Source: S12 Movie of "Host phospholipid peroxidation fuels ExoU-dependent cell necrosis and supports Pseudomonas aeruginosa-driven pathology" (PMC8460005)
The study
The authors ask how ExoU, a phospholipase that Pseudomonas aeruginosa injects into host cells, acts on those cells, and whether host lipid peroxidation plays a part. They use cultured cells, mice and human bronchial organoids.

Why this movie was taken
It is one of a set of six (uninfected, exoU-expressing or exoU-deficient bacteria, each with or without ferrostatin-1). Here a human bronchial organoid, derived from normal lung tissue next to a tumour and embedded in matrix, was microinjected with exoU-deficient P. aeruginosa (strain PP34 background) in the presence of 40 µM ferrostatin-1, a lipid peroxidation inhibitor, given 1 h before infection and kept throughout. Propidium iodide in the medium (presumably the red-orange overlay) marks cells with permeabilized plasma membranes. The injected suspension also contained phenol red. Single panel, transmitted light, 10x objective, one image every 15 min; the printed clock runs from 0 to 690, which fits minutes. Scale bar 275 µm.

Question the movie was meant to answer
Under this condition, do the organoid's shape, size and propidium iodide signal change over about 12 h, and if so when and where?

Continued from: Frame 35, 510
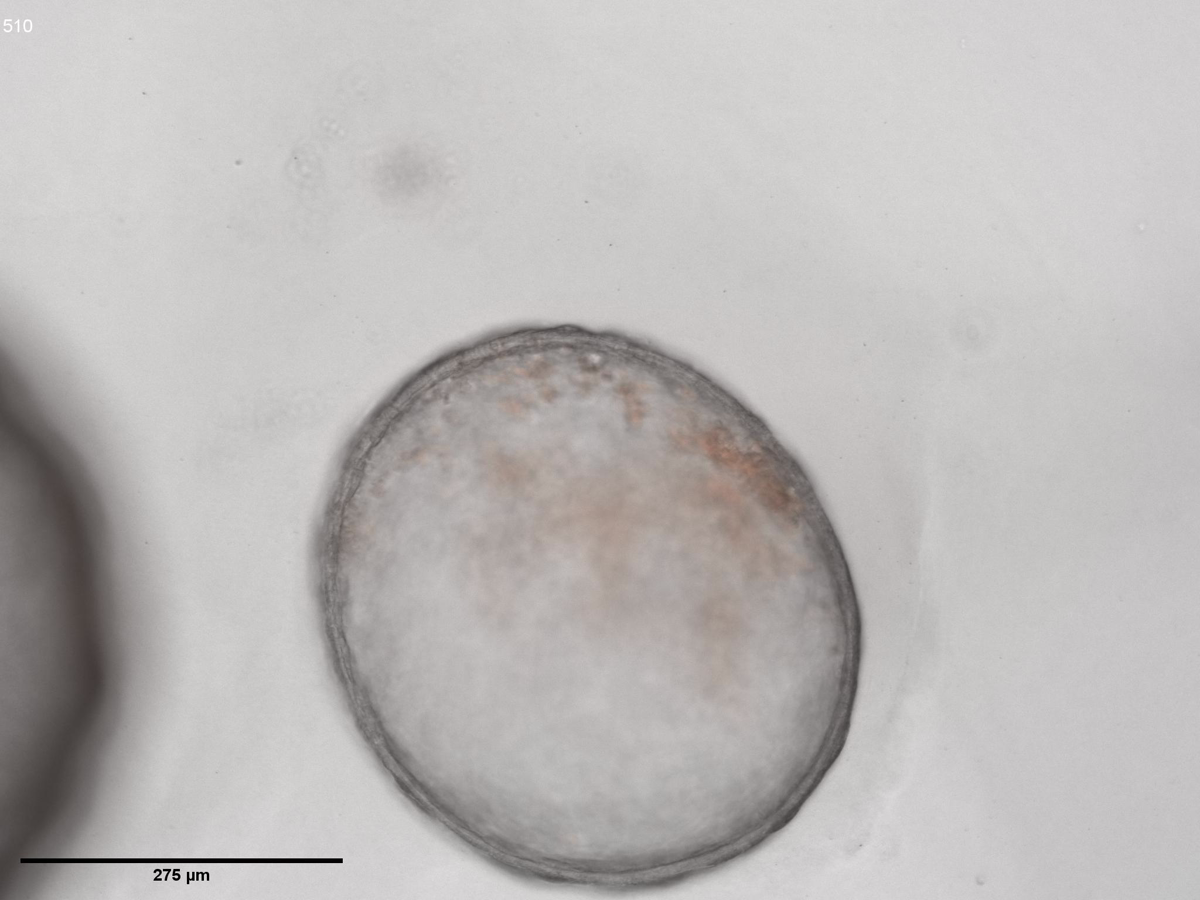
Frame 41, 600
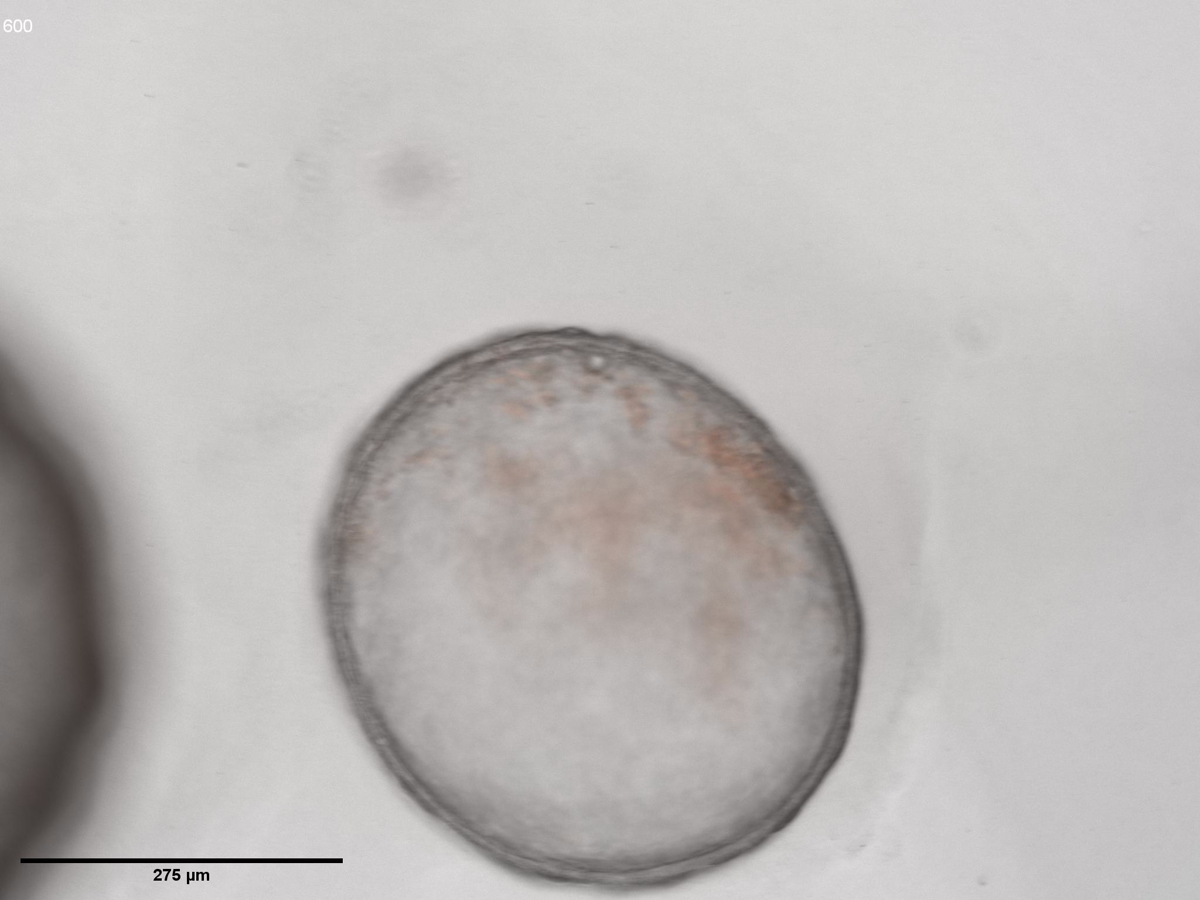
The epithelium remains closed and inflated at 600 min: its wall is continuous and taut, and the cyst has narrowed by a further 0.5–1%, to between 4 and 5% below its starting diameter. Slow net fluid loss therefore continues without any slackening of the wall.

Propidium iodide gains only a few percent more in the large clump, the smaller clumps and the deeper patches, which keep their layout. The faint label beside the wall facing the neighbour goes on building slowly. It stays confined to the place where it first appeared, so if wall cells are involved there, they are few.

The labelled material mostly keeps its place relative to the wall. If cilia are beating on the luminal face, they are not carrying this material around the cyst. It is probably held in thick mucus or attached to the epithelium, and some deeper patches could still be out-of-focus wall cells. The small clump that had become a thin streak keeps that form in the sharper images of this interval, which points to a lasting rearrangement of loose debris rather than motion blur.

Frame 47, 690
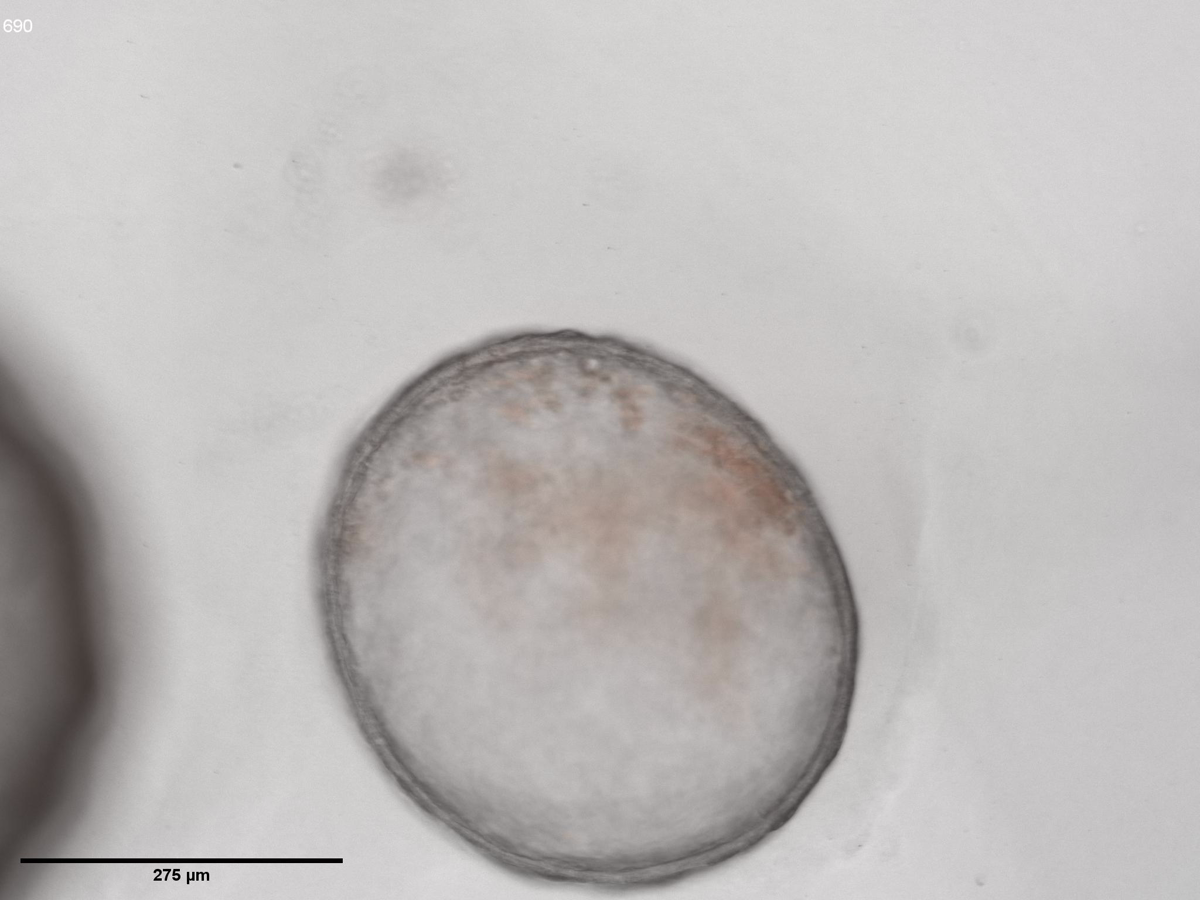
The epithelium ends the recording, 11.5 h in, still inflated and closed. Its wall is continuous and taut, the cyst is about 0.5% narrower than at 600 min, and propidium iodide marks the same clumps and deeper patches with almost no further gain. The large clump looks a little smoother and more blended, which focus can explain.

Over the whole movie the cyst narrowed steadily by about 5%, keeping its proportions. If depth shrank equally, it lost some 14% of its volume, so absorption or leak outran secretion throughout without collapse. Permeabilisation rose fastest in the first 4–5 h, in one half of the cyst, then slowed progressively without spreading along the visible wall. That course fits a limited early injury or a pool of shed cells better than progressive killing by the bacteria. The blurred neighbouring organoid also gains dye signal throughout, so part of the accumulation may not depend on events in this cyst.

Whether survival reflects the missing ExoU, ferrostatin-1 or the epithelium's own resistance needs the companion conditions.

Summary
The bronchial epithelium forms a hollow, fluid-filled cyst whose size depends on the balance between ion-driven secretion, absorption and leak. It stayed closed, smoothly rounded and free of visible breaches for 690 min after injection of ExoU-deficient bacteria with ferrostatin-1.

The cyst nevertheless lost size throughout. Compared with clock 0 it is about 1% narrower at 135, 3% at 315, 3–4% at 405 and 5% at 690; it shrank at about 3 µm/h in the first 5 h and 2 µm/h later. Both axes shrank in proportion. Distant matrix specks keep their spacing and the wall stays sharp, so drift or magnification does not explain this, and focus could account for only part. If depth shrank equally, volume fell by about 14%: net fluid loss without collapse.

Propidium iodide began as faint specks in clumped material along two stretches of the inner wall. It rose fastest in the first 4–5 h, reached about four fifths of its final gain by 405, and crept up until about 600. The label stayed mainly in one half of the cyst, and the visible wall stayed largely unlabelled. Shed dead cells trapped in mucus probably carry much of it, but out-of-focus wall cells may contribute.

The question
Shape: essentially unchanged, still rounded at 690. Size: a gradual, continuing decrease of about 5% in diameter, two thirds of it by 405. Propidium iodide: a limited rise, clear by 135, slowing after about 315 and nearly flat from 600, in clumps and deeper patches of one half. A faint patch beside the wall facing the neighbour builds slowly, with no clear spread along the visible wall.

The movie answers this clearly for shape and the course of the dye signal, but only partly for volume and for which cells are labelled, because there is one focal plane and one organoid. It cannot assign the outcome to ExoU loss, ferrostatin-1 or epithelial resistance. The companion recordings, one organoid each, give some scale. The organoid given exoU-expressing bacteria without ferrostatin-1 ends with far stronger, widespread label and a large bleb-like outgrowth. The one given exoU-deficient bacteria without ferrostatin-1 stays closed but narrows by about 13%.

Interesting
1. Both organoids here may lose fluid. The neighbour's border recedes by about 30 µm in view, of which roughly half remains (about 14 µm) once the shared drift of distant matrix specks is removed. A shared cause such as medium osmolarity, phototoxicity or recovery from handling is plausible. Uninfected companions change little (about 0 and −3%, from rougher outlines). Fairly sure for the injected cyst, much less so for the blurred neighbour, whose infection status is unknown. Test: z-stack volumes in uninjected and mock-injected organoids, with osmolarity control and CFTR activation.

2. Permeabilisation stays mainly in one half of the cyst. This may mark the injection site, settled debris or a bacterial niche. An uninfected companion also has clumped, labelled material along one side that roughly doubles in signal, so one-sided dye gain need not reflect bacteria. The asymmetry is certain; its cause is not. Test: record the injection site, use fluorescent bacteria and image in 3D.

3. The neighbouring organoid's rim roughly triples its dye signal and, unlike the injected cyst, shows no slowing. Its cells may be losing membrane integrity, or dye may be accumulating slowly in any organoid. Moderately sure of the rise, not of its source. Test: bring both organoids into focus and count labelled nuclei.

